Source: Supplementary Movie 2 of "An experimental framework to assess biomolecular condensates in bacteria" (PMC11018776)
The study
The authors express fluorescently tagged proteins in living E. coli and develop tests of the material state of the fluorescent foci they can form. Their main protein of interest is McdB, a cyanobacterial protein involved in positioning carboxysomes; it is compared with control proteins.

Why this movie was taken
It follows McdB while cell shape and volume are altered with a drug. E. coli BL21 (Arctic Express) cells carry a plasmid for mNeonGreen-McdB (mNG-McdB), induced with IPTG and arabinose, and are treated with A22 (10 µg/ml), an inhibitor of MreB. Left: phase contrast (gray). Centre: mNG-McdB fluorescence (green). Right: merge, with phase contrast in blue. The printed clock runs from 00:00 to 16:00, read here as hours:minutes (units not printed); about 481 distinct frames imply roughly 2 min between images. The scale bar is given as 2 µm. A matching movie of the control protein mNG-cIagg is separate and not shown here.

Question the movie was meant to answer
How is mNG-McdB distributed inside the cells over time during A22 treatment, and does that distribution change as cell shape and volume change?

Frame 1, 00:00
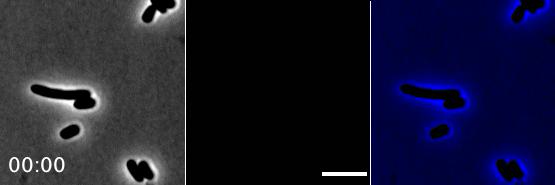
These E. coli still have the rod shape that MreB maintains, and they contain no detectable mNG-McdB. Several are short, straight-sided rods, two of them lying side by side, while one much longer, gently curved rod touches a short neighbour and may be a filament or undivided siblings. Normally, MreB filaments under the inner membrane direct the elongation machinery to insert peptidoglycan along the side wall, keeping cell width constant. A22 disrupts those filaments, so in other work treated cells that keep growing become wide and round; that has not visibly happened here.

The fluorescence is black even over the cells, so the reporter is below what this display shows. Most likely IPTG and arabinose induction has only begun, and protein must still be made and mNeonGreen must mature; display scaling set for brighter later frames could also hide a weak signal.

The test concerns concentration. A condensate in equilibrium with dissolved protein should form above a saturation concentration and dissolve if cell swelling dilutes the protein below it, whereas an insoluble aggregate should persist. Continued synthesis would counter dilution, so the outcome depends on how expression and volume growth balance. McdB's usual carboxysome partners are absent from E. coli, so any focus should mainly reflect its own assembly and the host cytoplasm.

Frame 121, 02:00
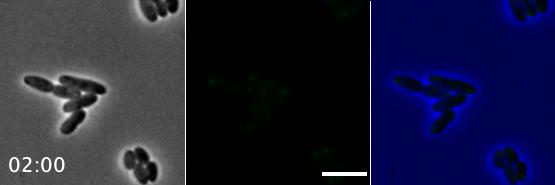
The cells keep growing and dividing under A22 while mNG-McdB starts to accumulate. The long rod resolves into two cells by 00:20, so it was probably a pair of siblings late in division. Its outer half then elongates and pinches in two by 02:00, and the side-by-side pair has become four cells. FtsZ-driven septation is therefore still working. Side-wall control seems to be slipping: several cells are broader and more oval, most clearly in the four-cell cluster, as expected when wall insertion loses MreB guidance, though most are still rods.

Faint mNG-McdB signal emerges around 01:20 and by 02:00 forms dim spots, one near the outer pole of the leftmost cell. The delay fits induction plus fluorophore maturation. McdB thus looks clustered almost as soon as it is detectable, but a dissolved pool below the display threshold could be hidden. Spots alone cannot separate condensate from aggregate, and swelling is still too slight to test dilution.

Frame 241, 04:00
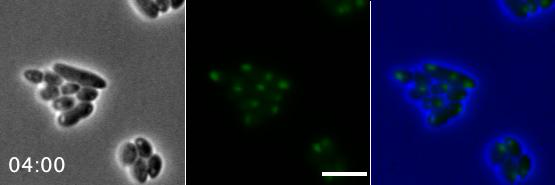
MNG-McdB keeps accumulating, and most of the added protein appears to join existing assemblies: the 02:00 spots brighten steadily in roughly the same places rather than multiplying freely or dissolving. Most cells carry one or two, often near a pole, which would fit exclusion from the nucleoid, though DNA is not labelled. When the leftmost cell divides around 03:20, its bright polar focus stays with the outer daughter and the sister has nothing comparable, so inheritance is unequal. A faint haze around the foci may be dissolved protein or blur.

Septation continues, with the central cells splitting by 02:40 and 03:40 into short, oval daughters. The long top rod lengthens without dividing, and the separate four-cell cluster broadens without adding cells, as expected when A22 disables MreB but growth continues.

Swelling has not dissolved the foci, but synthesis is probably outpacing dilution, so condensate and aggregate both remain possible. Pale phase spots near a few foci might be dense McdB bodies or cytoplasmic gaps.

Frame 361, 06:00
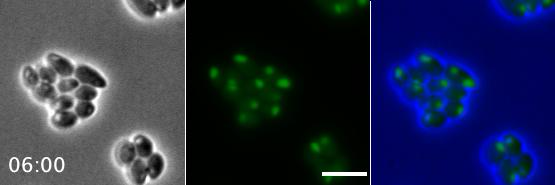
Septation still outpaces the loss of shape control. The long top rod, undivided at 04:00, splits by 04:40, and the waisted rod at the bottom of the colony splits by 05:20. The daughters become broad ovals rather than regaining straight sides, consistent with growth and FtsZ-driven division continuing while A22 keeps MreB from guiding wall insertion. The separate four-cell cluster swells slightly but does not divide.

Both dividing rods already carried mNG-McdB near opposite ends, so each daughter keeps at least one focus; here the septum partitions existing assemblies more evenly than in the earlier leftmost division. The foci brighten in place, and cytoplasmic haze also rises, most clearly after 05:00. A simple condensate at equilibrium should hold its dissolved concentration nearly constant as protein accumulates, but light from out-of-focus foci in thickening cells could also add haze. Synthesis probably still exceeds dilution, leaving the material state unresolved.

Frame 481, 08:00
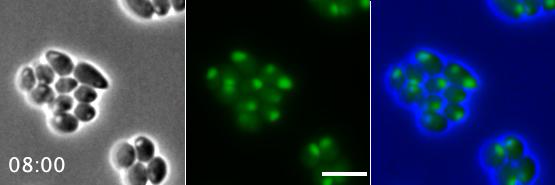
Division has paused while growth continues: no cell visibly completes a septum, yet the projected area of the main colony's ten cells grows by roughly a sixth and the daughters round up, most clearly the bottom cell of the colony and the left cell of the four-cell cluster. The added envelope is going into girth, as expected without MreB. FtsZ may struggle to close rings across such wide cells; in other work, extra division proteins including FtsZ help round, MreB-deficient cells divide [PMC8102728].

mNG-McdB now behaves differently from cell to cell. Most foci persist and brighten in place, but the one in the bottom cell loses definition between about 06:10 and 06:30 and is a broad haze by 08:00, still slightly brighter on its old side. Its peak dips only a few percent before rising again. This could be the first hint of dissolution during swelling, but a focus drifting out of the focal plane in a thickening cell would look similar, even though neighbouring foci stay compact.

The bottom cell's pale phase spot lay on its focus at 06:00 and outlasts it. Pale spots in the top, leftmost and lower-right cells still sit on compact McdB foci, so dense bodies remain a reasonable reading of those, while other foci lie over dark cytoplasm. Total signal rises about 1.7-fold, far more than area, so accumulation outpaces swelling.

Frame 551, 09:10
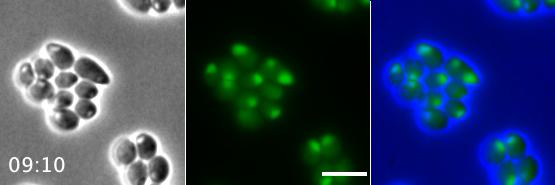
The cells keep swelling at much the same pace as before: their projected area grows by about 9% in these 70 minutes, close to the rate from 06:00 to 08:00. No septum closes, so growth has not slowed with the division pause, which points to impaired septation rather than a general growth arrest. The upper-right cell of the colony is broad at its inner end but still tapers at its outer pole, where its brighter mNG-McdB focus sits. That pole can be followed back to an end of the long rod at 00:00, so it was built before the cells lost their rod shape. In untreated E. coli, polar wall turns over little, so this old pole may keep its form while newer wall bulges.

McdB still accumulates, total signal rising by about a quarter, but it is shared more evenly within some cells. The small oval cell between the upper-right and lower-right cells, which carried a weak focus until about 08:00, is almost uniformly filled by 09:10. The lower-right cell's focus stops brightening while haze rises around it, and the bottom cell does not regain a compact focus, so its loss was not a brief flicker. Foci in the top, upper-right and two small central cells keep brightening in place. Partial dissolution would fit the cells that soften, but thickening, focus drift and new soluble protein could do the same.

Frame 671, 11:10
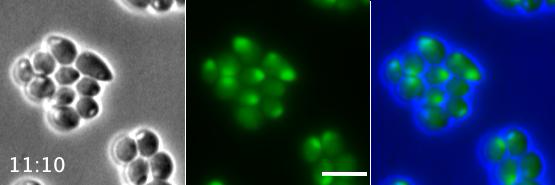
The cells keep growing into girth without dividing. All ten cells of the main colony persist and gain about 14% in area over two hours, slightly slower than before, with the top, bottom and lower-right cells becoming visibly rounder. Growth without MreB guidance explains this, and since growth continues, impaired septation in wide cells explains the lasting pause better than an arrested cell cycle.

mNG-McdB continues its slow redistribution, with no sudden loss of foci. The top cell's focus broadens, both small central cells keep bright foci, and the bottom cell stays diffuse. The lower-right cell changes most: its focus near the outer edge dims by about a tenth from around 10:40 to 11:10 while its surroundings brighten, although the focus persists. This is the clearest sign so far of local loosening, because foci in the other cells hold or brighten; a small focal shift is the main alternative.

The upper-right cell is informative: its inner focus spreads within the broad end, yet its focus in the tapered pole stays bright. Both share one cytoplasm, so simple dilution should affect both. The smaller body may be giving way first, or the thicker end may blur its focus more. Total signal rises by about a third, more than area, so the spread happens while McdB accumulates, not while it becomes scarcer.

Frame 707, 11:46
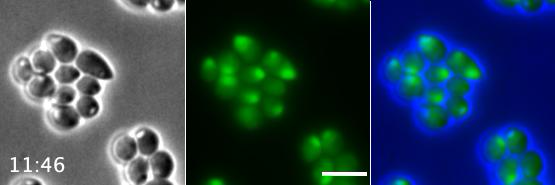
Shape and McdB pattern are close to steady over these 36 minutes: no cell divides, area grows by only about 3%, rounding advances barely if at all, and mNG-McdB keeps its cell-to-cell distribution. Protein is still accumulating, with total signal rising by roughly 8%. Small changes in focus sharpness come and go; the lower-right cell's focus recovers part of the brightness it lost before 11:10 and remains near the outer edge, so I see no further dissolution here.

That stability is informative. GFP-sized proteins diffuse at several square micrometres per second in E. coli [PMC3182251], so a freely soluble protein should even out across a cell within seconds. Yet the upper-right cell keeps its bright focus in the tapered pole and a weaker one at the broad end. Something must therefore retain McdB, probably self-assembly, perhaps with nucleoid exclusion holding the bodies at the periphery. Foci in the top and small central cells also stay put, while the bottom cell remains diffuse. Slow exchange with a dissolved pool could produce this balance, but so could stable aggregates beside soluble protein.

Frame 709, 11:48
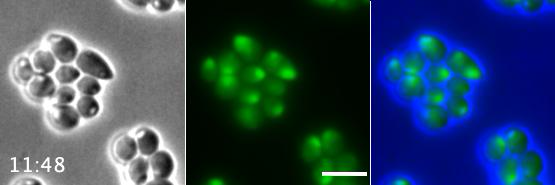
The cells and mNG-McdB do not visibly change over these two minutes. No septum forms and no cell measurably widens, as expected when growth into girth only shows over tens of minutes. The foci in the two small central cells and in the tapered pole of the upper-right cell stay put, while the bottom cell remains diffuse. Foci that hold still this long are not freely mixing with the cytoplasm, but molecules could still be exchanging in and out of them unseen, so stillness does not distinguish a condensate from an aggregate.

One comparison limits the dilution idea. The small oval cell is also diffuse, although it is much less swollen than the bottom cell, so large volume alone does not explain which cells lack a compact focus. Nor does a plain shortage of McdB: averaged over the cell, its signal is about that of the lower-right cell, which keeps a focus. Its even level is close to the haze around the foci of several neighbours, as expected if it sat near a shared saturation concentration, though light spilling from bright neighbours makes that comparison rough. Its weak earlier focus could also have left the focal plane.

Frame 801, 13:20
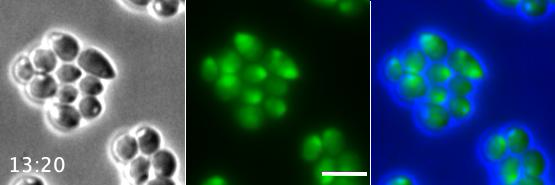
The cells keep swelling slowly without dividing, gaining about 7% in area over an hour and a half. The two small central cells and the lower-right cell become slightly rounder, which fits continued wall growth without MreB guidance.

mNG-McdB resumes its gradual spread after the near-steady stretch around 11:46. In the upper-right cell, signal extends from the tapered pole toward the mid-cell from about 12:00 to 12:20, while the inner focus stays weaker. The lower-right cell's edge focus broadens into a softer cap. Focus-to-cytoplasm contrast falls in these cells, yet the foci in the top cell and both small central cells remain in place. The bottom and small oval cells stay diffuse.

Dilution is a poor explanation on its own. Total signal rises by about 16%, and average brightness per area rises in nearly every cell, so synthesis at least keeps pace with growth; the tapered-pole focus itself grows slightly brighter. Either assemblies are loosening for some other reason, such as changed cytoplasmic conditions in these cells, or new soluble McdB is filling the cytoplasm around intact foci, with thicker cells adding blur. The oval cell is the exception: its signal barely rises, so it may have nearly stopped making McdB.

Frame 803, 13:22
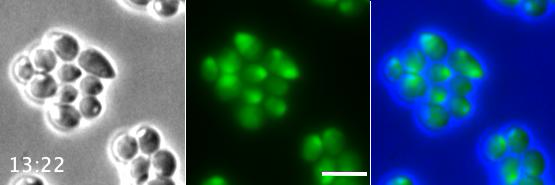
The cells and their mNG-McdB pattern do not visibly change over these two minutes: no septum forms, no cell measurably widens, and small differences in focus sharpness are no larger than frame-to-frame flicker. The loosening described up to 13:20 is therefore slow, with no sudden collapse of assemblies here.

The lower-right cell holds its McdB unevenly in both frames, with a brighter cap at the outer edge, a weaker patch on the inner side and a slightly dimmer zone between them. A nucleoid occupying the middle could exclude McdB assemblies and produce this arrangement, though DNA is unlabelled. The bottom cell, by contrast, is nearly even throughout, as expected if its visible McdB is mostly dissolved, although an out-of-focus body could look similar. Neighbours thus keep different distributions under the same drug, so each cell's own McdB content and volume probably matter more than treatment time alone.

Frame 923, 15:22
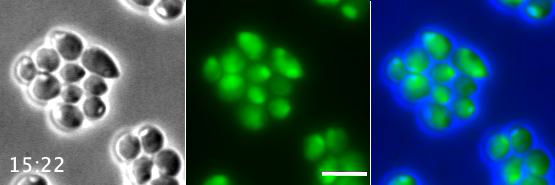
MNG-McdB continues to spread through the swelling cells, gradually and without any focus abruptly collapsing. In the top cell, signal that was concentrated toward the outer end extends across most of the body. In the lower-right cell the cap and inner patch merge, leaving it filled but still brighter toward the outer edge, and the lower small central cell fills while staying brighter toward one end. The upper-right cell's tapered pole and the upper small central cell hold distinct bright regions. On the opposite side of the colony, the large lower-left cell swells most and becomes one of the brightest, filling outward from the assembly it holds against its neighbour. No cell divides, and total area rises by only about 5%.

The cytoplasm brightens, but so do the old focus sites, and total signal rises by about 18%. Contrast therefore falls because the cytoplasm fills faster than the foci grow, not because foci dim. McdB is clearly still accumulating; some may leave loosened assemblies, and a thickening cell's blur could add to the evenness. A simple condensate with a fixed saturation concentration should send added protein into the dense phase, so steadily rising haze is not its plainest prediction.

The small oval cell gains almost nothing while its neighbours brighten, which fits synthesis that has nearly stopped there better than a hidden focus.

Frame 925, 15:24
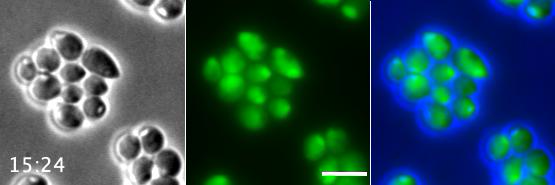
The cells and their mNG-McdB do not visibly change over these two minutes: no septum forms, no cell measurably widens, and differences in sharpness are within frame-to-frame flicker. The spreading described up to 15:22 therefore remains a slow process.

What persists is still uneven. The upper small central cell keeps a bright body at one end beside a dimmer but clearly filled cytoplasm, the upper-right cell keeps its bright tapered pole, and the lower-right and lower small central cells stay brighter toward one side. Freely dissolved McdB would even out within seconds, so something still retains it there, probably self-assembly. In other work, McdB expressed in E. coli forms polar foci that coexist with a dilute cytoplasmic pool [PMC10554743], and this mixture looks much the same. A concentrated body alongside a dissolved pool fits a condensate still above saturation, but also a stable aggregate with soluble protein around it.

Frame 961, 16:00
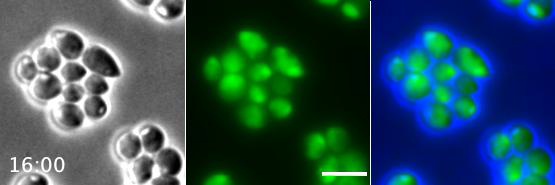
The cells end the movie rounded and undividing, with growth almost stopped and the McdB pattern nearly steady. Over these 36 minutes no septum closes, area rises by only about 1%, and total mNG-McdB signal by about 4%. The contrast between bright regions and cytoplasm does not change beyond flicker: the tapered pole of the upper-right cell and the end of the upper small central cell stay bright, and the small oval cell remains dim.

Across the whole movie, McdB goes from compact, often polar foci in rods to broad, uneven filling in rounded cells. Dissolution driven by dilution is the expected picture for a condensate, but here brightness per area rose in every cell of the colony from 06:00 to 16:00, by more than the cells widened. Average McdB concentration therefore probably rose, and falling concentration did not drive the spread.

The matching mNG-cIagg movie is a useful contrast: its cells also round up under A22, yet its foci stay compact and sharply bounded to 16:00 and increase in number, while most cytoplasm stays dark. Swelling and blur thus do not by themselves erase foci, which favours a more soluble, exchangeable McdB. One warning comes from the same control, where a broad haze at the colony centre gives way to a sharp bright focus late on, showing that an out-of-focus body can pass for dissolved protein.

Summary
MreB normally guides wall synthesis along the sides of E. coli, keeping rods narrow. With A22 present, cells keep growing but gradually lose that control. Rods at 00:00 divide repeatedly, and their daughters become broad ovals; the last clear septum in the main colony closes around 05:20. From 06:00 to 16:00 its ten cells remain undivided and gain about 70% in projected area, at a steady rate until about 09:10 and then more and more slowly, with almost no growth after 15:20.

mNG-McdB is undetectable at 00:00, appears around 01:20 and soon gathers into one or two foci per cell, often near poles. Foci brighten in place and are partitioned, sometimes unequally, at division. The bottom cell's focus loses definition between about 06:10 and 06:30, the small oval cell's weak focus is gone by 09:10, and the lower-right cell's focus dims by about a tenth around 11:00. The pattern is nearly steady around 11:46, spreads again until about 15:20, and then barely changes. Total McdB signal rises throughout. Self-assembly probably retains McdB locally, while continued synthesis and perhaps release from assemblies fill the cytoplasm.

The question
The movie partly answers it. The distribution does change: compact foci at 06:00 give way to mixed focus and haze at 11:46 and 13:22, then broad, uneven filling at 16:00, with foci about 1.8 times wider than at 06:00. This happens as cells round and widen, so the two changes are associated. Loss is gradual and incomplete, with the upper-right cell's tapered pole and the upper small central cell among the last to keep distinct bright regions.

Dilution is not shown to be the cause. From 06:00 to 16:00, signal per projected area rises two- to fourfold in each of the ten cells, more than the cells widen, so average McdB concentration probably rises. Most old focus sites also keep brightening; contrast falls because the cytoplasm fills faster. In the cIagg control, cells also round up under A22, yet foci stay compact to 16:00 and grow in number, so swelling alone does not spread foci. That favours soluble, exchangeable McdB over a rigid aggregate. It does not prove dissolution: soluble protein could fill around persistent bodies, and control cells kept dividing after 06:00, so the two movies are not perfectly matched. Measured volumes and concentrations, with expression switched off before swelling, are needed.

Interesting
First, the upper-right cell swells at its inner end but stays pointed at its outer pole, where McdB remains bright. That pole can be traced to an end of the long rod at 00:00, before cells lost their rod shape. Old, inert polar wall may resist rounding, and nucleoid exclusion may hold McdB there. The shape and lineage are clear; the causes are speculative. Pulse-labelled fluorescent D-amino acids and a DNA stain would test them.

Second, the small oval cell accumulates McdB with the others until about 11:00 and then almost stops, while most neighbours gain a quarter to a half more, so it looks strikingly dim at 16:00. Low inheritance does not explain a late stall; lost plasmid or reduced synthesis might. I am fairly sure of the stall, unsure of the reason. A second constitutive reporter on the plasmid would help.

Third, pale phase spots in the top, leftmost and lower-right cells sit on or beside their McdB foci, and in the control the large cIagg foci are phase-pale too, so some are probably dense protein bodies. Not all foci are pale: those of the two small central cells lie over dark cytoplasm. The bottom cell's pale edge outlasts its focus and needs another explanation, such as phase halo in a thick cell. A thickened periplasm is less likely, since a wide MreB mutant had a thinner one [PMC12528386]. A membrane dye and cells lacking McdB would distinguish these.

